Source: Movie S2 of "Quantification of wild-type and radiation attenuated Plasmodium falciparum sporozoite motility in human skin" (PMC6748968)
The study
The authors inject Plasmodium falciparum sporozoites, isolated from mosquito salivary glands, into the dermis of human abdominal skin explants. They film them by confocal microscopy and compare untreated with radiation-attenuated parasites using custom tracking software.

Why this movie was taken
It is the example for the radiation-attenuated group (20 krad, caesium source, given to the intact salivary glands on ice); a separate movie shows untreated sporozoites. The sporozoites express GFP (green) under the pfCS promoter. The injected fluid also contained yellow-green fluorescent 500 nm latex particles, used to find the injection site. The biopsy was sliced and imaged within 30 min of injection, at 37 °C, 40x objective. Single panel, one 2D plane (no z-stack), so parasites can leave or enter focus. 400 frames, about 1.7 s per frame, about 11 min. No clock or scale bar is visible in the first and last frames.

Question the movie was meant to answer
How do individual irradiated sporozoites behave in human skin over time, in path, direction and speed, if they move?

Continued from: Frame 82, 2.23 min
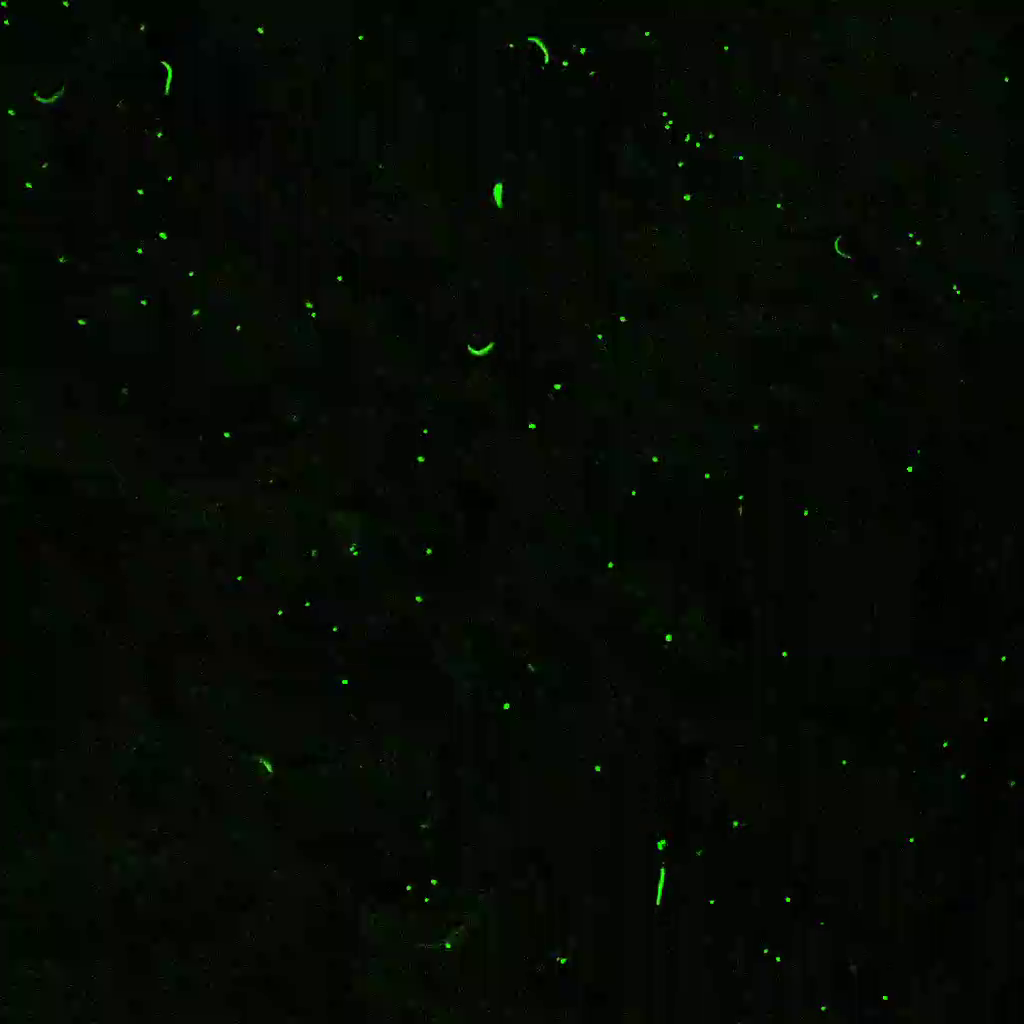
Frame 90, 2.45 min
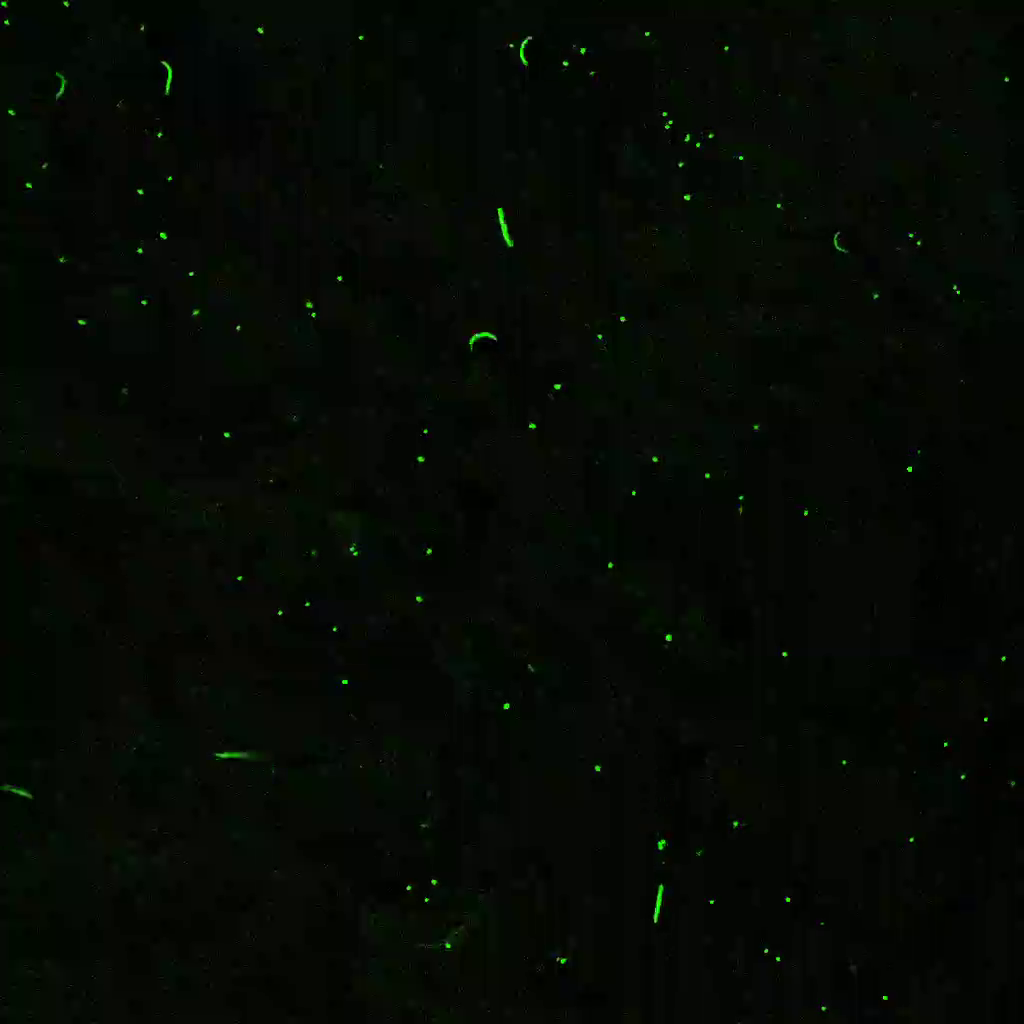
Irradiated sporozoites keep recovering from apparent stops, so pauses here probably reflect local geometry or grip more often than loss of the motor. The short, thick parasite above the central crescent lengthens into a straight rod: its rear stays nearly fixed while its front extends for several seconds, then the whole cell advances toward the crescent before pausing. This fits unfolding or swinging back into the plane after a steep turn, and argues against damage or rounding up.

The central crescent sweeps clockwise through about half a turn in 7 s, then nearly stalls, again moving in bursts. The circler nearest the upper edge hesitates mid-turn and completes just over half a loop, while the upper-left one makes about three-quarters. The hairpin parasite creeps forward half a body length, then almost stops.

In the lower left, a short profile stretches into a full-length glider with a blurred rear, probably levelling into focus. Another sporozoite enters from the nearby field edge, its identity unknown. The two held cells stay put.

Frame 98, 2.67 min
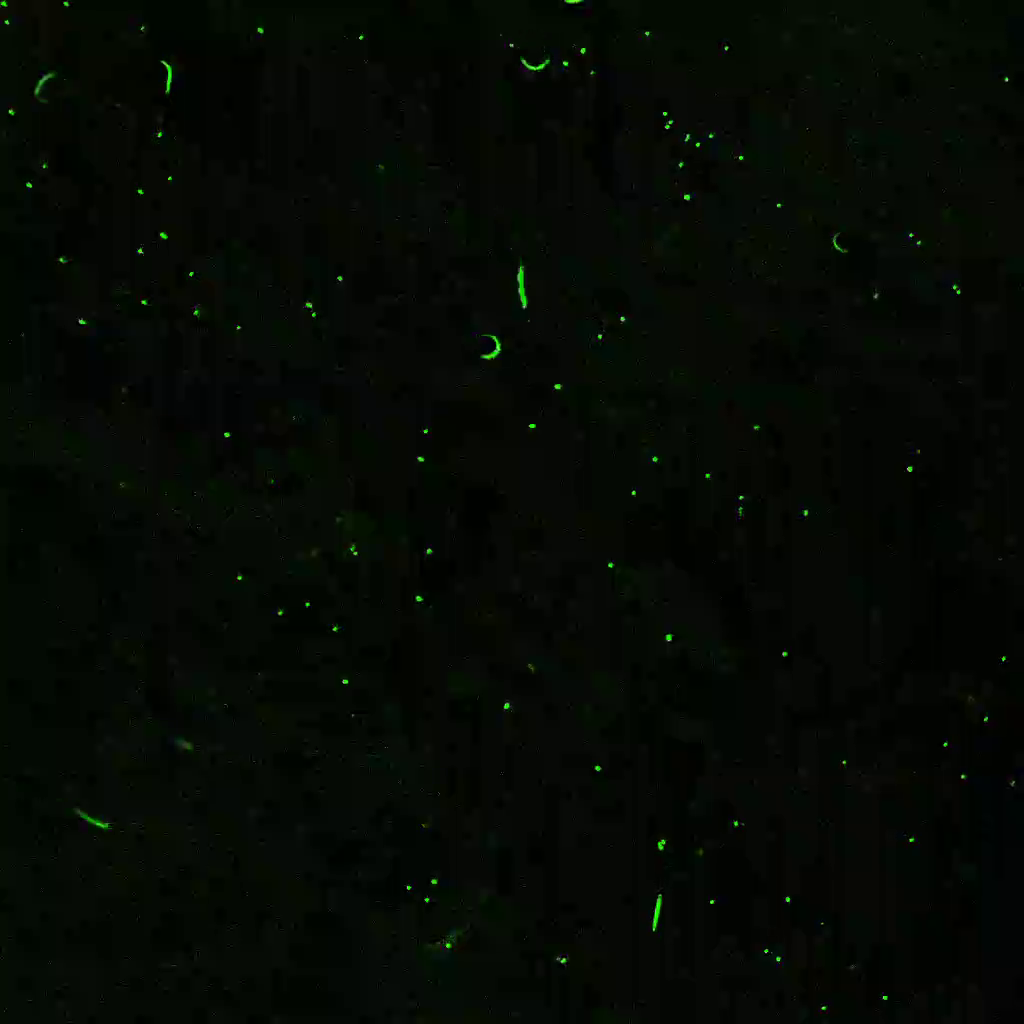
Travelling sporozoites cross the same patch of dermis on opposing headings, which suggests each is steering by its own shape and local matrix rather than being carried by fluid or following a shared cue. In the lower left, the newcomer glides about two body lengths inward from the field edge at roughly 1.8 µm/s on the assumed cell length. Its neighbour moves the other way, bends partway, then shrinks to a faint streak as its front blurs first, so it is probably diving out of the plane.

The rod above the central crescent stays nearly still for about 5 s, then advances roughly 1.5 body lengths in 8 s. It changes heading and briefly kinks, as if flexing along a narrow path, and quickly regains the usual gliding speed.

The circler nearest the upper edge makes about three-quarters of a clockwise loop and the upper-left one just over half. The central crescent manages only about a third, unevenly. The hairpin parasite barely creeps, and the two held cells stay put. The curved sporozoite at the upper edge dips into view once more, as it has roughly every 35 s and always crossing the same way, which suggests a fourth clockwise circler centred just outside the field.

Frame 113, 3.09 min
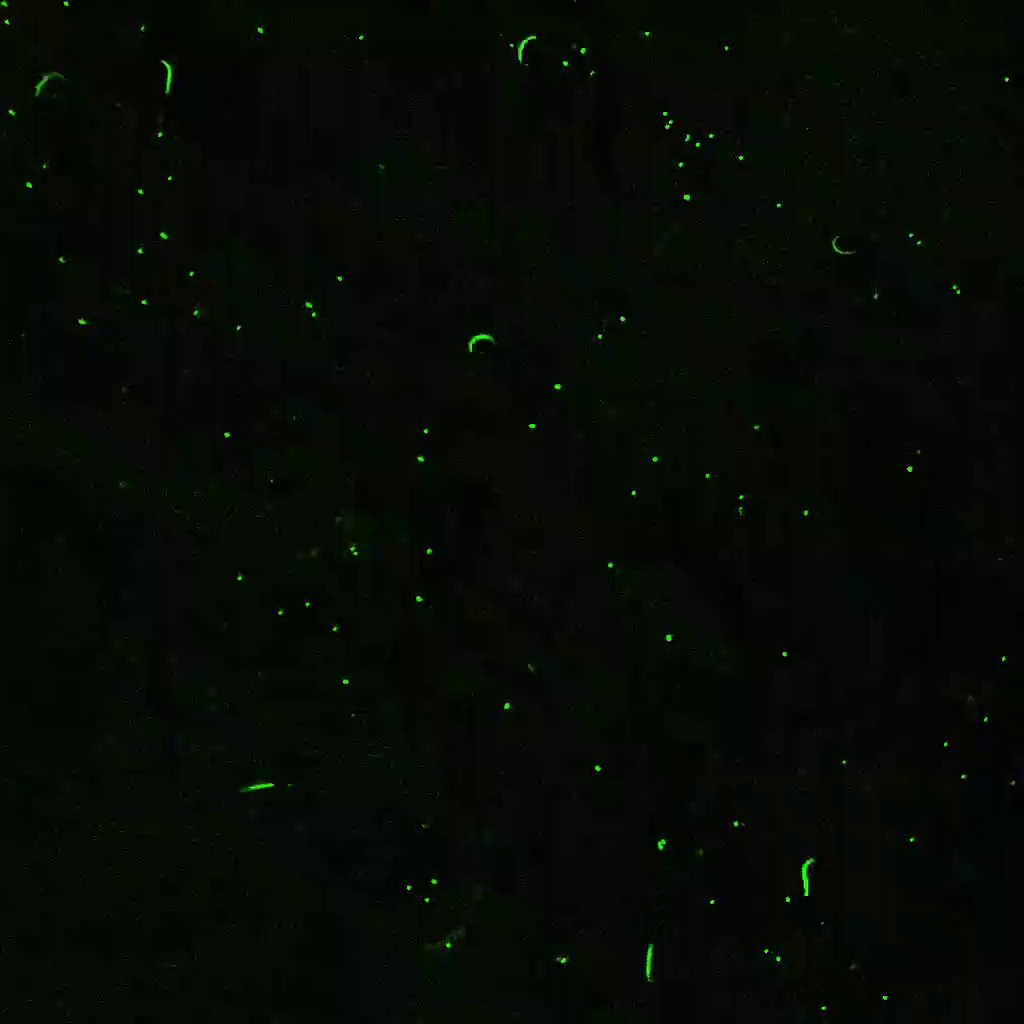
Irradiated sporozoites can sustain fast gliding through dermis, not just brief bursts. The lower-left traveller covers about four body lengths in 25 s, near 2 µm/s on the assumed cell length, on a gently bending path. It dims and shortens partway without slowing, so it probably dipped through the focal plane.

Near the lower edge another parasite rises into focus, front first, and glides past a motionless latex particle, heading opposite to the hairpin parasite. It then nearly stops as its leading tip hooks sideways, perhaps probing around matrix. The hairpin parasite itself resumes, slowly but steadily, at roughly 0.6 µm/s.

The rod above the central crescent shortens as it advances, then vanishes, most likely diving. The crescent stalls for about 7 s, then sweeps clockwise by roughly half a turn; the other two circlers complete about one turn or slightly more. The far-side held crescent extends one end slightly along its curve, either a small creep or a tilt into focus; the other held cell stays put.

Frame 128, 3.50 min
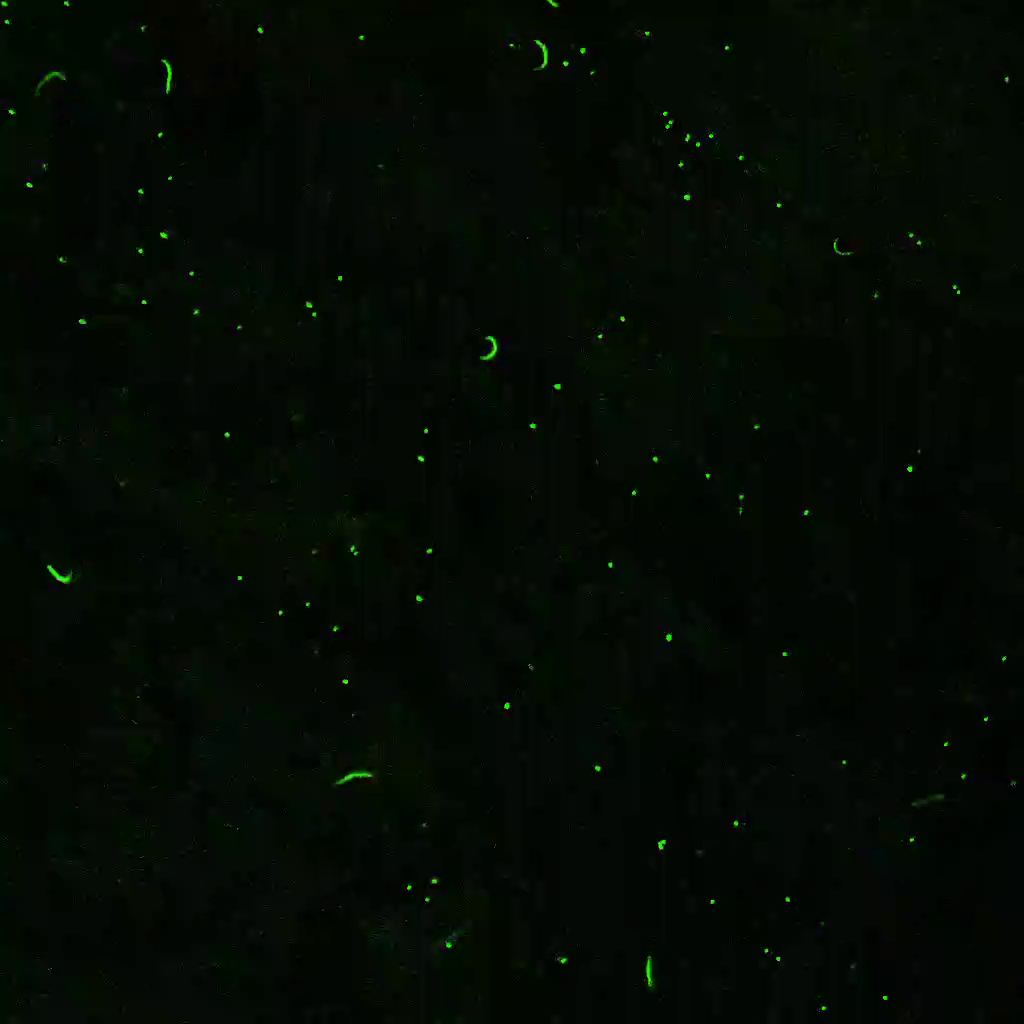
Irradiated sporozoites steer by leading with the front tip and letting the flexible body follow through the matrix. The parasite near the lower edge, whose tip I suggested was probing, was starting a turn: its rear follows round the bend, then the cell straightens and glides about 3.5 body lengths on the new heading before fading, probably out of focus.

The lower-left traveller bends gently from side to side over about 2.5 body lengths but slows markedly towards the end. Between the matrix and loss of grip, the frames cannot decide.

Near the side edge, a new sporozoite emerges as a short streak, swings clockwise through about half a turn with an angular bend, then almost stops.

The circler nearest the upper edge completes nearly one and a half clockwise loops, the upper-left one about one, and the central crescent only about a third, slowly. The hairpin parasite has nearly stalled again; the two held cells stay put.

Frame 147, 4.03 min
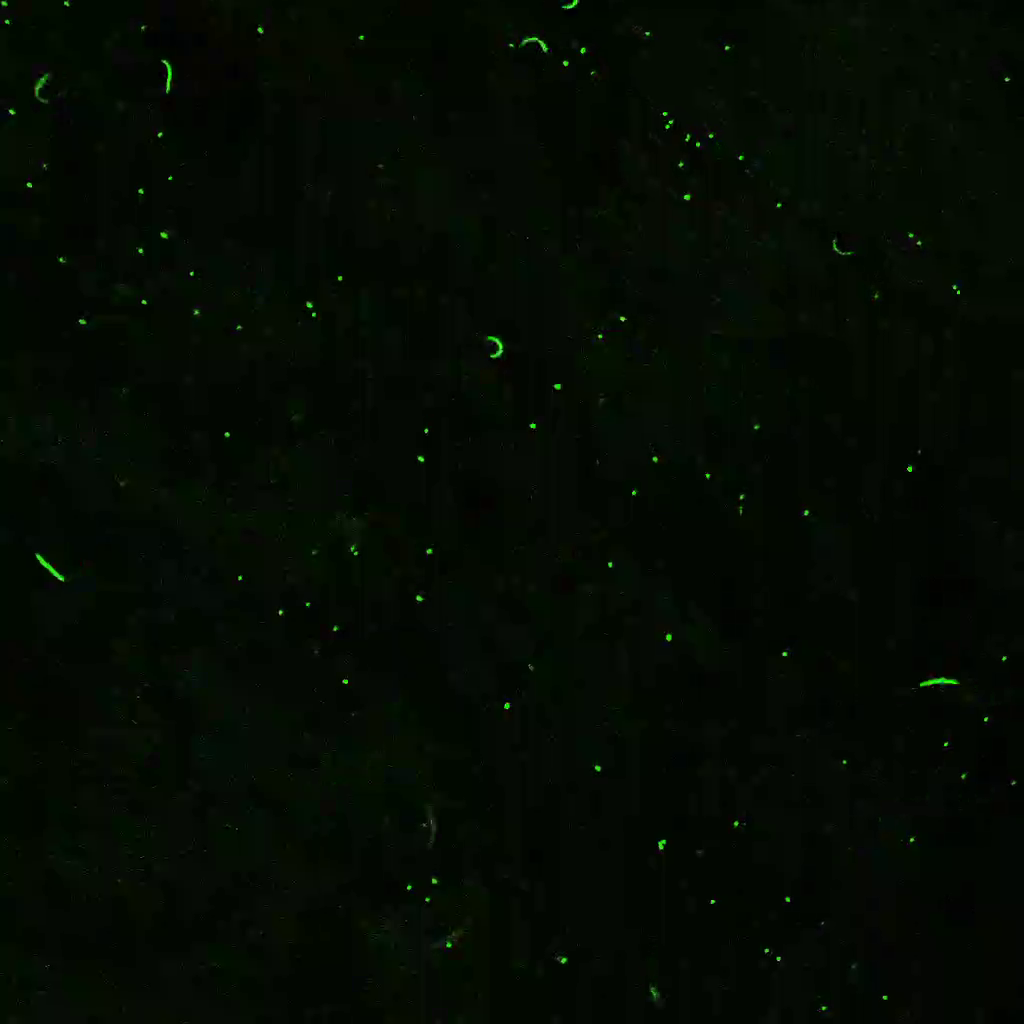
The central crescent regains a smooth turn: it sweeps one full clockwise loop in about 32 s and ends almost where it began. Its recent slowness was therefore reversible, as intermittent grip would predict. The other two circlers each complete about one and three-quarter loops, still near 18 s per turn, so none of the three shows lasting decline after four minutes.

The travellers mostly leave the plane. The lower-left one shrinks to a short piece and is gone within about 10 s; a blurred crescent then appears roughly two body lengths away, possibly the same cell gliding just out of focus. The fading parasite near the far side vanishes toward the field edge, and 10-15 s later a sporozoite comes into focus about three body lengths away, heading back inward at about 2 µm/s. A turn out of plane is plausible, but identity is unproven.

The bent parasite near the side edge rests about 15 s, then creeps forward and straightens as its hooked rear is drawn in. The hairpin parasite blurs and shortens, probably tilting away. The two held cells remain put.

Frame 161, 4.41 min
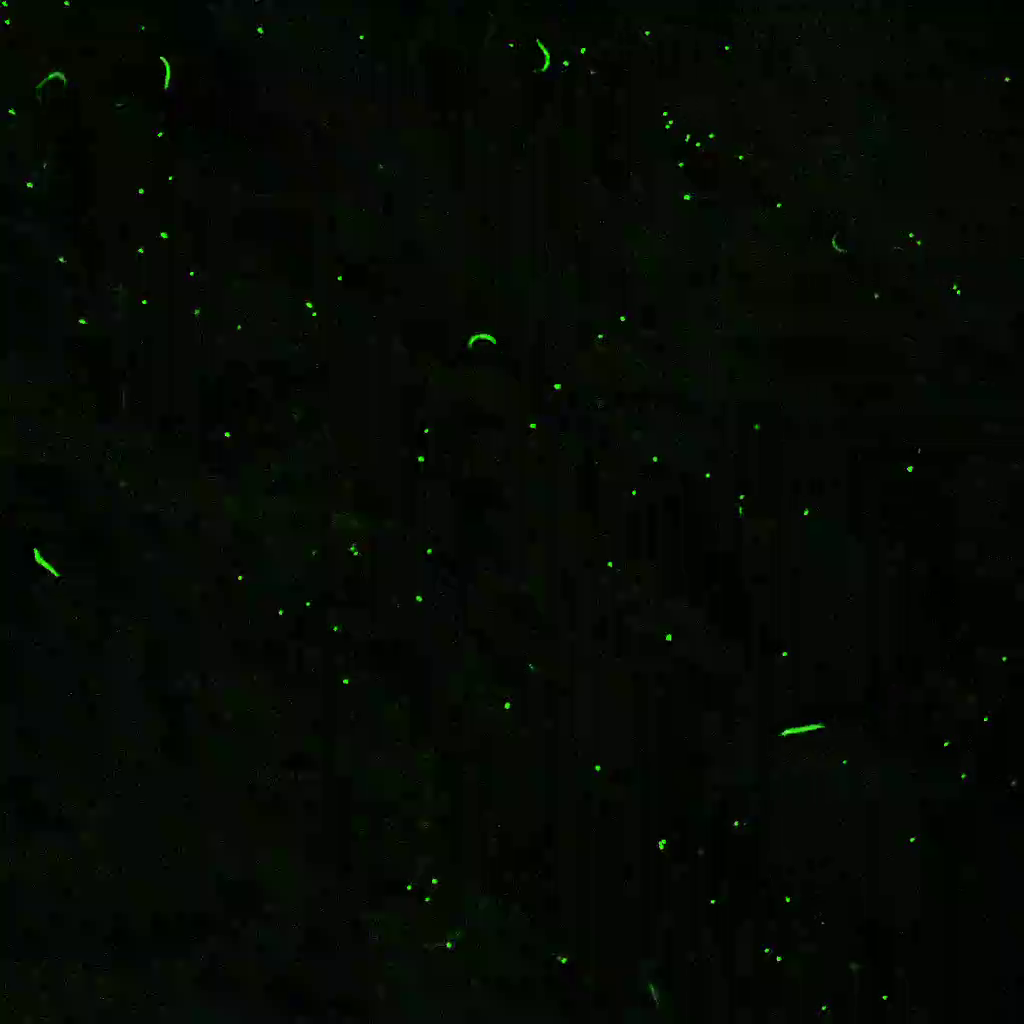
The irradiated glider heading inward from the far side shows a sharp bend costing it speed without stopping it. It first runs at about 2.5 µm/s on the assumed cell length, then its front swings onto a shallower heading and the body kinks for a few seconds. After the rear follows round and the cell straightens, it continues at roughly half its earlier pace, covering about 3.5 body lengths in all. Collagen probably forced the turn, though weaker grip could also slow it.

The two upper circlers each complete about one and a quarter clockwise loops, near 18 s per turn. The central crescent makes three-quarters, now smoothly, which matches its recent 32 s loop. Its slower pace therefore need not come from stalling, and may reflect weaker propulsion or more drag.

The parasite near the side edge creeps slightly and bends at one end. The far-side held crescent slips a little clockwise along its own curve, perhaps a weak glide or a focus shift. The blurred lower-left crescent fades, and the upper-edge parasite leaves view.

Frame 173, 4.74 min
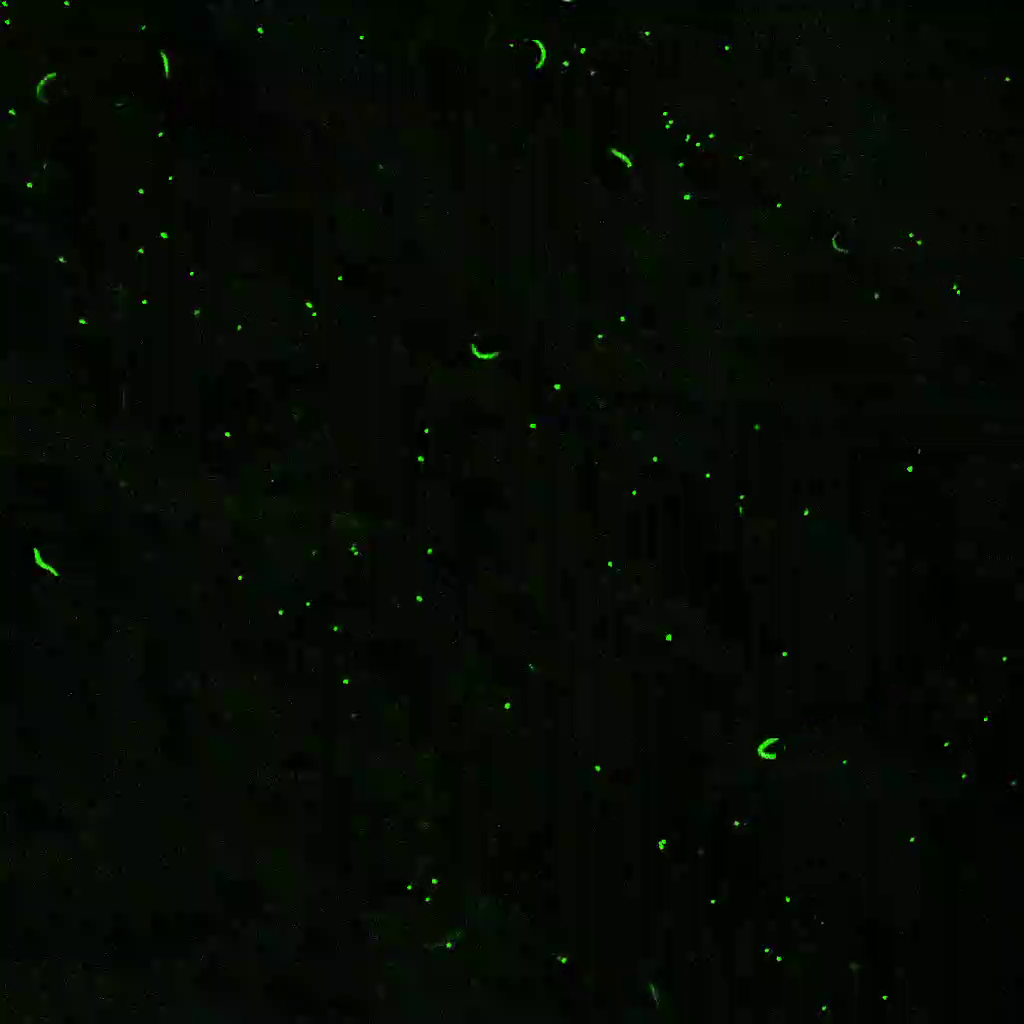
Another irradiated traveller now makes a hairpin turn, showing again that these sporozoites can reverse course without switching off propulsion. The front of the inward-heading cell curves aside, its straight body bends behind it, and by the end the cell is folded into a hook with its tip pointing back the way it came. The rear advances only about one body length in 20 s, roughly 0.6 µm/s on the assumed cell length, so it has slowed further since its last bend. The turn is anticlockwise, like the earlier hairpin, and probably reflects a collagen obstacle rather than the cell's preferred clockwise curvature.

The central crescent covers just over half a clockwise turn, creeping for several seconds midway and then sweeping fast. Uneven grip therefore still contributes to its slow pace, which I had begun to doubt. The circler nearest the upper edge completes about one turn, and the upper-left one about three-quarters after a brief slowdown.

Below the upper circler, a sporozoite grows from a short streak to nearly full length, probably rising into focus. The elongated upper-left parasite, held until now, slips forward by about a quarter of its length while its visible profile shortens by roughly a third. It probably creeps and tilts partly out of the plane, so being held need not mean a dead motor. The far-side crescent stays put.

